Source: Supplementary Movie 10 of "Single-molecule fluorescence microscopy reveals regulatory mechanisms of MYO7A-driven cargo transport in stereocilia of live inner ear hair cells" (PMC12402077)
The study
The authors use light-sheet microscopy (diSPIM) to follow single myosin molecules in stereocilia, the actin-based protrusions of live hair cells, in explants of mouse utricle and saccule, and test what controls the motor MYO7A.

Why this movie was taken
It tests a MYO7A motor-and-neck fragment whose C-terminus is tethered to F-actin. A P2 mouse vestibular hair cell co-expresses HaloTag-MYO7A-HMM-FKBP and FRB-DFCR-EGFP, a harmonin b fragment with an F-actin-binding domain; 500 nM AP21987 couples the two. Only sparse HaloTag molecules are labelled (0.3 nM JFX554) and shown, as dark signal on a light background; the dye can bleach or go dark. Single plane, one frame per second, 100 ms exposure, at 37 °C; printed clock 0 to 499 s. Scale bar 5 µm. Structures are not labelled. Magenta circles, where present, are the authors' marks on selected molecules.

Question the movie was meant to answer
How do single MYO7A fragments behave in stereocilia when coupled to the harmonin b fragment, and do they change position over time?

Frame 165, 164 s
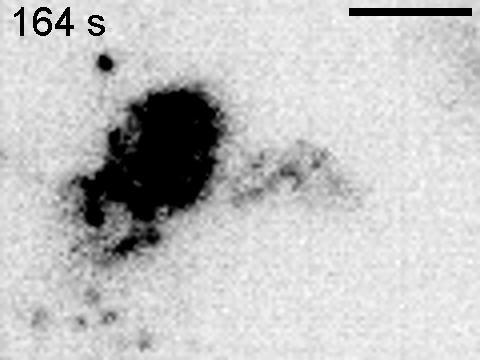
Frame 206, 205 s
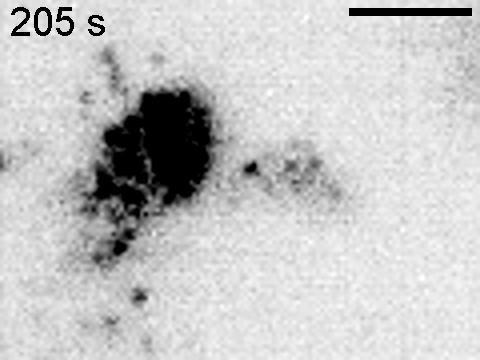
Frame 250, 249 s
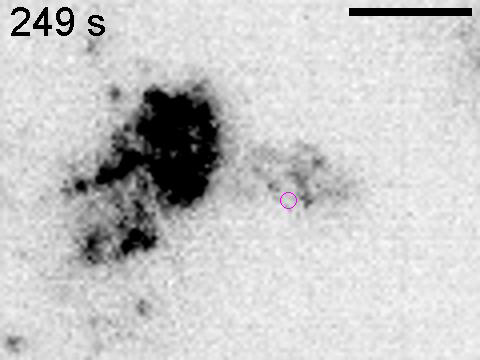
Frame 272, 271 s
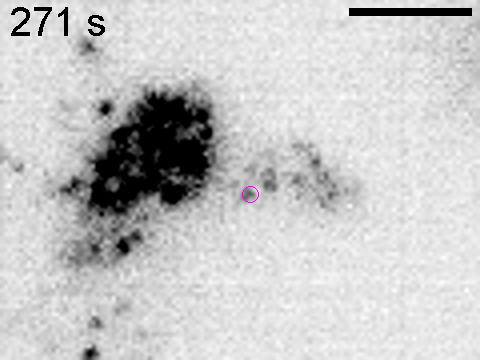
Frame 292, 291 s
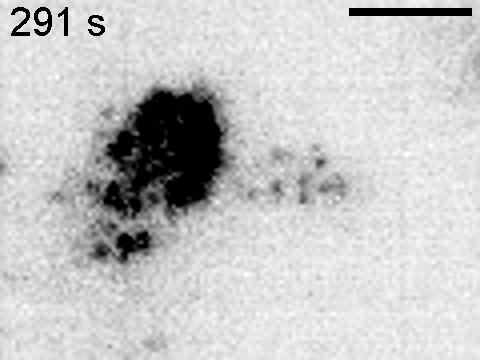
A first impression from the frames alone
One tethered motor appears to make two successive holds and tipward jumps, each old site emptying as the next fills. The notes record holds within about 0.1 µm at 240-248 s and 249-257 s, with displacements of about 0.8 µm at 249 s and 0.6 µm at 258 s, while neighbouring long-held sites stay still. Walking at the 8-22 nm/s reported for dimerised human MYO7A cannot cover this in about a second. Inference: the complex lets go of actin, slides or diffuses along the same stereocilium, and is recaptured by the head or the harmonin b foothold. Such a catch-slide-catch mode would be a different transport mechanism from stepping. A handoff between blinking molecules, and selection of tipward examples by the authors, remain open.

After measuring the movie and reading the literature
One spot swap in a stereocilium, identity unproven
In a sensory hair-cell bundle one fluorescent spot disappears just as a twice-as-bright spot appears about 0.75 µm nearer the tip; this may be one motor hopping or two different molecules, and the claimed second jump does not land on a steady spot.

Does one MYO7A motor fragment, coupled to an actin-binding piece of harmonin b, let go of actin, slide, and get caught again nearer the tip? The decisive tests, two-colour labelling and faster imaging, cannot be run on this movie, and the chance test that can be run is inconclusive.

One of the two claimed jumps is seen. A dim spot is present to frame 249; at frame 250 it is gone and a brighter spot stands 0.7-0.8 µm tipward on the same line, staying nine frames. The bundle does not shift along its axis then. The second jump is not seen as a change between holds: the circled site shows a weak blink, nothing, then one clear spot.

Identity is the central problem. The second spot is 2.1 times brighter, and none of 58 steady tracks changes by twofold, which favours two molecules, though a change of depth could do the same. My first count of unselected spot swaps looked like chance, but it used thresholds at which the dim spot was not tracked, so it did not test this event. Repeated at lower thresholds, loose counts mostly stay near chance (one setting p = 0.03). Under a rule shaped to the event, it is the only match in the movie, with 0.08-0.37 expected and p between 0.07 and 0.28. That rule was chosen after the fact. The result neither proves nor removes a real hop.

The evidence on the tether conflicts. The authors find stepwise movers more often with coupling (0.0032 vs 0.0008 per s, P = 0.033), but by manual tracking that excludes back-and-forth molecules. In my counts the clear tipward excess is in one untethered cell, Movie 4 (7 against 1.1 expected away from circled frames). It is absent in Movies 2 and 7 and threshold-dependent in Movie 3. Each is a single cell.

The paper already marks this molecule as stepwise, and its Fig. 5e kymogram appears to contain the event, unarrowed. The release idea is stated in the review file and preprint.

I put a handoff between two molecules at about 50%, release, diffusion and rebinding at about 38%, and a tether-specific sliding mode at about 7%. What is seen is one spot swap; the mechanism is untested, and nothing here supports a new transport mode.

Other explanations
1. Same molecule releases, diffuses along the stereocilium and rebinds, with no directed sliding. About 38%. For: exact timing, same line, strict match unique in this movie; Movie 4, with untethered motor, shows 7 tipward vs 1.1 expected and 3 rootward vs 1.1 away from circled frames, also above a local time-shift null of 1.8. Against: 2x brightness rise; most loose counts in Movie 10 near chance; Movie 4 is one dense cell, where linking errors or slow movers could add pairs.
2. Tether-specific tipward catch-slide-catch. About 7%. For: the paper finds more stepwise movers when coupled, 0.0032 vs 0.0008 per s, P = 0.033, which goes against my reading. Against: manual tracking with back-and-forth movers excluded; 3 of 10 uncoupled images also contain them and 2 plotted coupled images have none (read by eye); Movie 4; second jump fails.
3. Continuous walking. About 2%: needs at least 730 nm/s; dimers go 101±53 nm/s, fastest plotted about 265 nm/s by eye.
4. Drift, focus or processing artefact. About 3%: along-axis shift 0.1 px or less.

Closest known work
Nearest: PMC12402077 (source, opened): same movie and same circled molecule, called stepwise directional movement. PMC11100596 (preprint, passages opened): says tethered myosins move 'only when the tail is released from F-actin' and rejects inchworm motion because steps were 100-200 nm. Left as new: only the 0.73-0.81 µm size of this one change, its 2x brightness rise, and the failed second step.
PMC5077179 (passages opened): single myosin 10 molecules combine diffusion with directed movement, and short Brownian walks can look directed by chance; different motor, no actin tether.
PMC7835385 (search listing only, not opened): M7BP dimerises Drosophila myosin-7a in vitro.

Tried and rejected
Drift, saturation and repeated frames do not explain jump 1. The first pair count was kept only as a movie-wide result, because it did not contain the A-B pair; repeated at lower thresholds in a check. Circle residues: inpainted, faint remnants persist; B is equally strong in unringed frame 250, and the Movie 4 excess survives dropping circled frames. Bundle shift as the cause of the Movie 4 excess: frame-to-frame 0.13 µm or less. Movie 4 rootward pairs are not significantly above chance (3 vs 1.1, p = 0.09; local null p = 0.21), so undirected hopping is not shown there either. Movie 3 ranged from p = 0.01 to 0.62 with threshold. Literature searches found nothing closer.

